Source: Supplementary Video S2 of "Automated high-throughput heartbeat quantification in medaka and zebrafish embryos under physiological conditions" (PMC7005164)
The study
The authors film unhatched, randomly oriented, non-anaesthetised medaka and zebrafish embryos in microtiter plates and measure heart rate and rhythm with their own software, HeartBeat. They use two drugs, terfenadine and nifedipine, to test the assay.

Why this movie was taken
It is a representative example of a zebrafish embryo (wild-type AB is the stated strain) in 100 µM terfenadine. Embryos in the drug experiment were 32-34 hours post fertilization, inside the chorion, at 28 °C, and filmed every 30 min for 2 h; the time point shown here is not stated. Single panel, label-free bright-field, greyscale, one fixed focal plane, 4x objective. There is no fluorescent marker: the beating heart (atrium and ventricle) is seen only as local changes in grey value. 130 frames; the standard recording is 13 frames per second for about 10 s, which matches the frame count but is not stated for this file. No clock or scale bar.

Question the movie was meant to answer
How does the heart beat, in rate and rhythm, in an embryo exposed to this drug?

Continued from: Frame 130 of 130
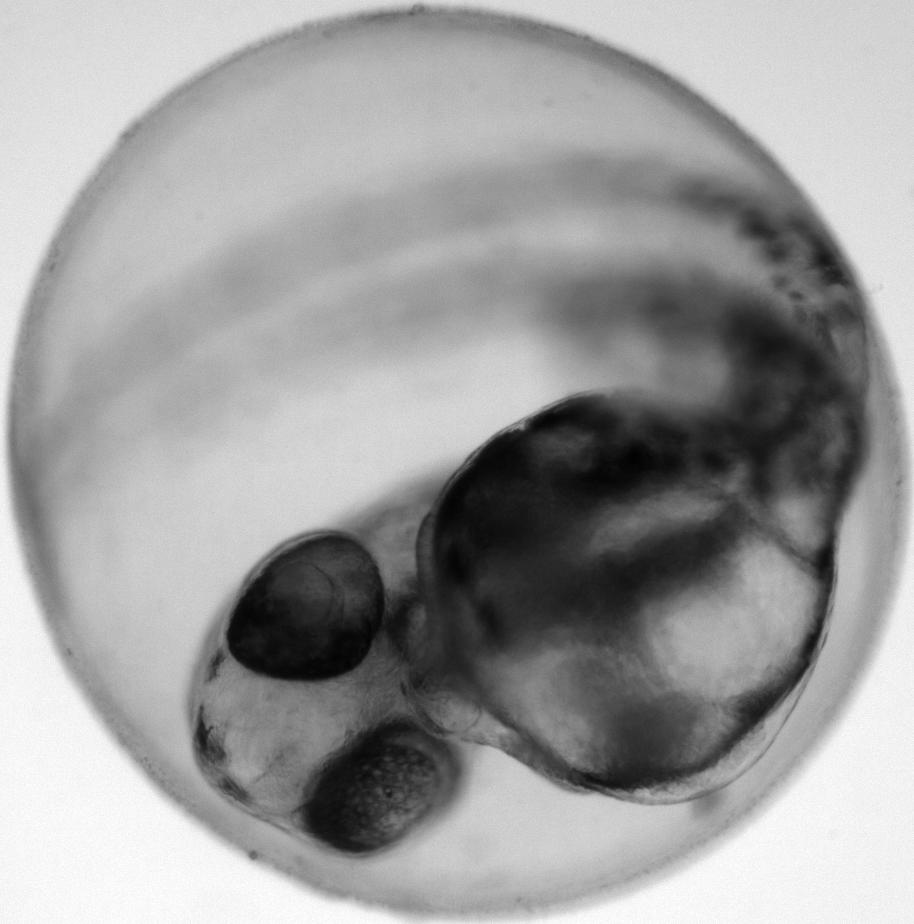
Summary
The heart kept beating under terfenadine throughout the recording, about 10 s at the assumed 13 frames per second. In zebrafish, inflow pacemaker cells excite the atrium and then the ventricle. Calcium drives shortening, and repolarisation readies the cells for the next impulse.

The chamber beside the nearer eye, probably the ventricle, beats once every 8.9 frames (0.69 s). It is widest near frames 5, 14, 23, 32, 41 and so on to 121 and 130, and smallest near 10, 19, 28, 37 and so on to 126, when its outline is about a third narrower. Contraction takes four to five frames and refilling about four.

The pale oval near the other eye moves twice per ventricular beat, about every 4.45 frames: once with the ventricle widest, once with it smallest. Blood cells drift toward the heart in the venous channel along the yolk edge, also in two surges per beat. There was no pause or drift, and the pericardial space did not visibly swell.

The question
Answered for rhythm, largely for coupling. The ventricular rhythm is regular: intervals between frames 5 and 122 vary by about 1 per cent, with no missing beat. That gives about 1.5 beats per second, or 88 per minute, if 13 frames per second is right. Untreated embryos are reported at 106 per minute at 24 hours and 137 at 48 (PMC13262856), so the ventricle is slow for its age, but no untreated or earlier recording of this embryo is shown.

The oval's two movements per beat are nearly equal in size and about half a cycle apart, and they do not follow the large movements of the ventricular wall. The simplest reading is an atrium beating at about 175 per minute with every second impulse blocked. The authors present this movie as an example of 2:1 block, and their medaka example shows the same pattern, one chamber at half the rate of its neighbour. In explanted zebrafish hearts terfenadine prolonged the action potential until only every other stimulus was answered (PMC7844309). That the oval is atrial is inferred from timing, and an atrial rate of 175 is high for this age, so the frame rate or age may differ from the standard; the ratio does not depend on either.

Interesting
First, the unanswered oval movement falls when the ventricle is at its smallest. An impulse arriving then would meet cells that are still contracted and probably refractory, which would explain why the block is so stable. Confidence is moderate. Voltage imaging of both chambers at 100 frames per second would show whether the blocked impulse dies at the canal or in ventricular muscle.

Second, the wide dome lasts about two of nine frames, while the narrow outline lasts about five. Prolonged contraction from delayed repolarisation could shorten filling, but a wall leaving focus could mimic this. Confidence is low. Volumetric chamber measurements before and after terfenadine would test it.

Third, venous inflow slows or briefly reverses twice per ventricular beat, slightly more around the unanswered movement. An atrium contracting against an unfilled but still contracted ventricle could push blood back. Confidence is low, since venous flow can also surge twice in a normal beat. Tracking single blood cells at the inflow, together with both chambers, before and after block, would decide.

The body wall beneath the heart ripples once per ventricular beat, so the beating heart probably tugs neighbouring tissue.

